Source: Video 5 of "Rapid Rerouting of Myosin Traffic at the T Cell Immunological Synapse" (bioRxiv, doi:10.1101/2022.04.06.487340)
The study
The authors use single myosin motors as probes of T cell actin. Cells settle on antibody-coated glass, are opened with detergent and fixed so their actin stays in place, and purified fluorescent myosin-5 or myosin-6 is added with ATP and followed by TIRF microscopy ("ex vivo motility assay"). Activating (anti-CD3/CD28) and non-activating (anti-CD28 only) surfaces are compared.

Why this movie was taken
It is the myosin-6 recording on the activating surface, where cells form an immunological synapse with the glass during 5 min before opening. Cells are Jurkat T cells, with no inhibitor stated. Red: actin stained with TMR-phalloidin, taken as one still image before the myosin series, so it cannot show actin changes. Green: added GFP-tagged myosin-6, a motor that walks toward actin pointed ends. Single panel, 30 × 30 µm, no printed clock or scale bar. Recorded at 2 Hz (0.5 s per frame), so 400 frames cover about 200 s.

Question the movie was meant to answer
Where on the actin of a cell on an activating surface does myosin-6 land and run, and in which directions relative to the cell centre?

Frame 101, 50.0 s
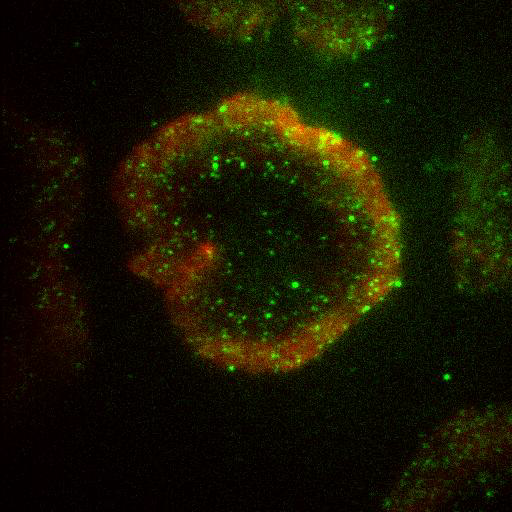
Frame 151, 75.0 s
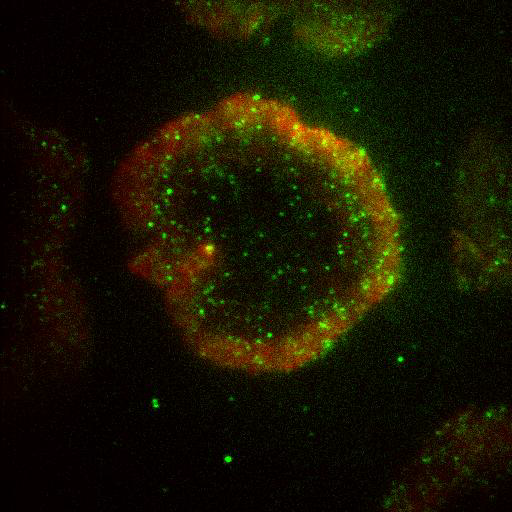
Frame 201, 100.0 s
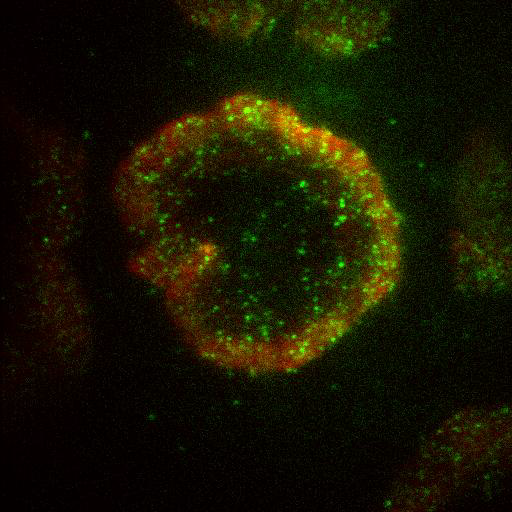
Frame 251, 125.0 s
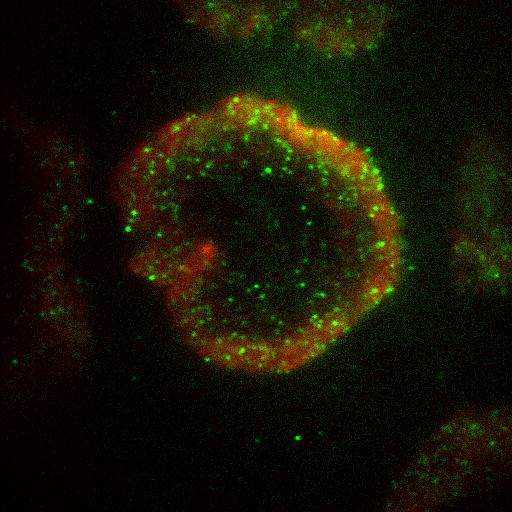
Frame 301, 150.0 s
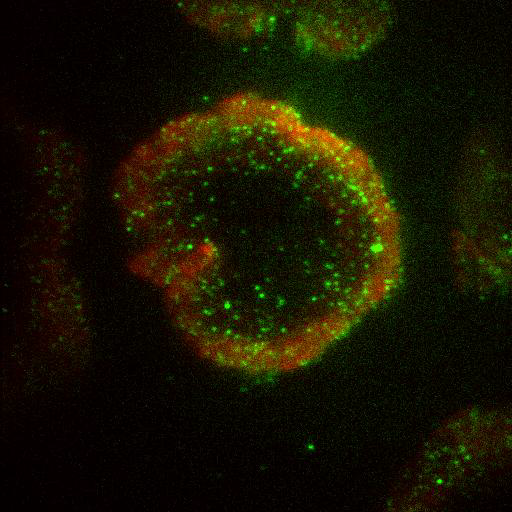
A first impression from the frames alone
A faint-actin band recruits as many motors as much brighter actin. Frames: a loose line of separate myosin-6 spots parallel to the ring reappears beneath the upper ring, for example at 50.0-51.0, 91.0, 96.5, 131.0 and 188.0 s. The notes find binding there equal to that on actin two to three times brighter, recurring in separate halves of the recording. Inference: filaments in this band are unusually accessible, for example exposed arc bundles lacking tropomyosin or other blocking proteins, or lying closest to the glass. Spots are also easier to detect here than on the crowded ring, so part of the excess could be a counting effect.

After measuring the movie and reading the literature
Faint inner synapse actin binds many myosin-6 motors
In one T cell opened after contact with an activating surface, a dim strip of actin inside the bright outer ring holds about 70% as many added myosin-6 spots per area as the ring on actin stained about 4.5 times more weakly, but the strip hardly stands out from equally dim actin elsewhere in that cell, and the authors' own landing map already shows it.

When a T cell meets an activating surface it builds a bright actin ring around a dim centre. The first reader proposed that a faint strip inside the upper ring recruits as many myosin-6 motors as much brighter actin. The cause cannot be tested here: no stain for arc or filament-coating proteins exists, and this is the only myosin-6 synapse movie (1 of 1).

Motors do bind the strip heavily. After drift correction and registration, occupancy measured by temporal autocovariance dips 3.0 um below the upper edge, recovers at 4.0-4.4 um and then collapses, while actin simply declines. The binding lasts through all eight 25-s blocks and does not rest on a few sticky sites. Equality with the ring holds by one of two measures. Counted spots reach 0.72 of the ring (CI 0.68-0.76) on actin stained 4.5 times more weakly; correcting for slightly poorer detection on the ring lowers this to about 0.64. Autocovariance gives equality (43.8 v 43.3), helped by slightly brighter spots in the strip. The strip matches or beats the ring in 11% of frames. Counting bias alone therefore does not explain it, but 'equal' is too strong.

The strip is not clearly special. In this cell motors rise almost in proportion to actin while it is dim, then level off on bright actin (slopes 0.90 and 0.34; autocovariance 1.12 and 0.35). A first test against equally dim actin gave 1.3- to 1.6-fold excess, from five blocks chosen after the fact. Against the cell's own actin curve the excess is 1.17-fold by spots and 1.42-fold by autocovariance; 4% and 9% of dim windows do as well, and 15 of 18 sectors have some inner rise. Slopes below one also occur in 3 of 3 other motor movies, two of them resting cells, so levelling is not shown to belong to the synapse; pixel-binned data in one resting cell are closer to proportional.

My inference, untested, is that phalloidin reports every filament while motors reach only accessible ones. The position fits the pSMAC, where myosin-2 arcs are known (PMC5560663), but run directions support arcs only in one of four sectors and at one length cut.

The paper plots this very cell in Fig. 3A with inner landings visible, and states that myosin-6 concentrates at the pSMAC and that traffic is surprising on sparse central actin. Figs 5 and S2 contain only whole-cell features. What remains new is a one-cell ratio that depends on a linear red scale. Interest is low.

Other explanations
1. Counting effect alone (about 5%). FOR: efficiency 6-10 points lower on the ring. AGAINST: corrected ratio still about 0.64 against 0.22 for actin; C1, count-free, equal.

2. Depth in the TIRF field, with the strip closer to glass (about 10%). FOR: slightly brighter spots. AGAINST: depth would dim actin and motors together; brightness differs only about 20%.

3. Specially accessible or blocker-free arc bundles (first reader; about 12%). FOR: block test against equal actin 1.73 v 1.34 spots (p=0.003), C1 49 v 30 (p=0.006), but 5 v 43 blocks, post hoc; upper-strip runs over 0.3 um favour the circumferential axis (cos2 0.35, CI 0.27-0.44, n=54). AGAINST: weak after position scan; with a 0.2 um cut the direction bias is gone (0.47, CI 0.41-0.53), and 3 of 3 other sectors tested show none (0.51-0.55).

4. Traffic convergence from both sides (about 5%). FOR: Fig. 4B. AGAINST: new landings are themselves frequent and only 7-10% of tracks move over 0.3 um.

5. Chance bump selected by eye, on top of the levelling (about 8% as the whole story). FOR: rises in 15 of 18 sectors. AGAINST: present in all eight time blocks, though blocks share the same actin.

6. Nonlinear red display scale: would change the 4.5-fold figure; cannot be tested from the AVI.

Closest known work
Nearest: the source preprint 10.1101/2022.04.06.487340 (opened): same cell, same inner landings, same conclusion that motors use sparse actin and that myosin-6 concentrates at the pSMAC. Left as new: only the ratio to actin and the detection check, in one cell.

PMC5560663 (passages read): concentric myosin-2 arcs in the T cell pSMAC, also seen with phalloidin; similar place, no added motors.

PMC4377546 (passages read): myosin V/VI scaffolds on extracted keratocyte actin; cites Brawley & Rock 2009 for myosin V, VI and X preferring different architectures in extracted cells. Same kind of assay, no synapse. Brawley & Rock did not come up in search and was not opened.

PMC11338116 (search opening only): tropomyosins inhibit Myo1C; different motor.

PMC9142150 (search opening only): actomyosin arcs in B cell synapses; no added motors.

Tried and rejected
Red as a time series (constant; its noise correlates with green within a frame at r=0.54, probably codec chroma coupling; only its mean used). Missed spots as sole cause and sticky sites. Different dwell. Tangential runs as proof of arcs (one sector, one length cut). A unique concentric band (15 of 18 sectors have some inner rise). Levelling as a synapse-only property (resting cells also have slopes below 1). Neighbouring cells as controls: R 15-29 carry 0.6-1.5 spots/um2, but their focus and illumination differ.

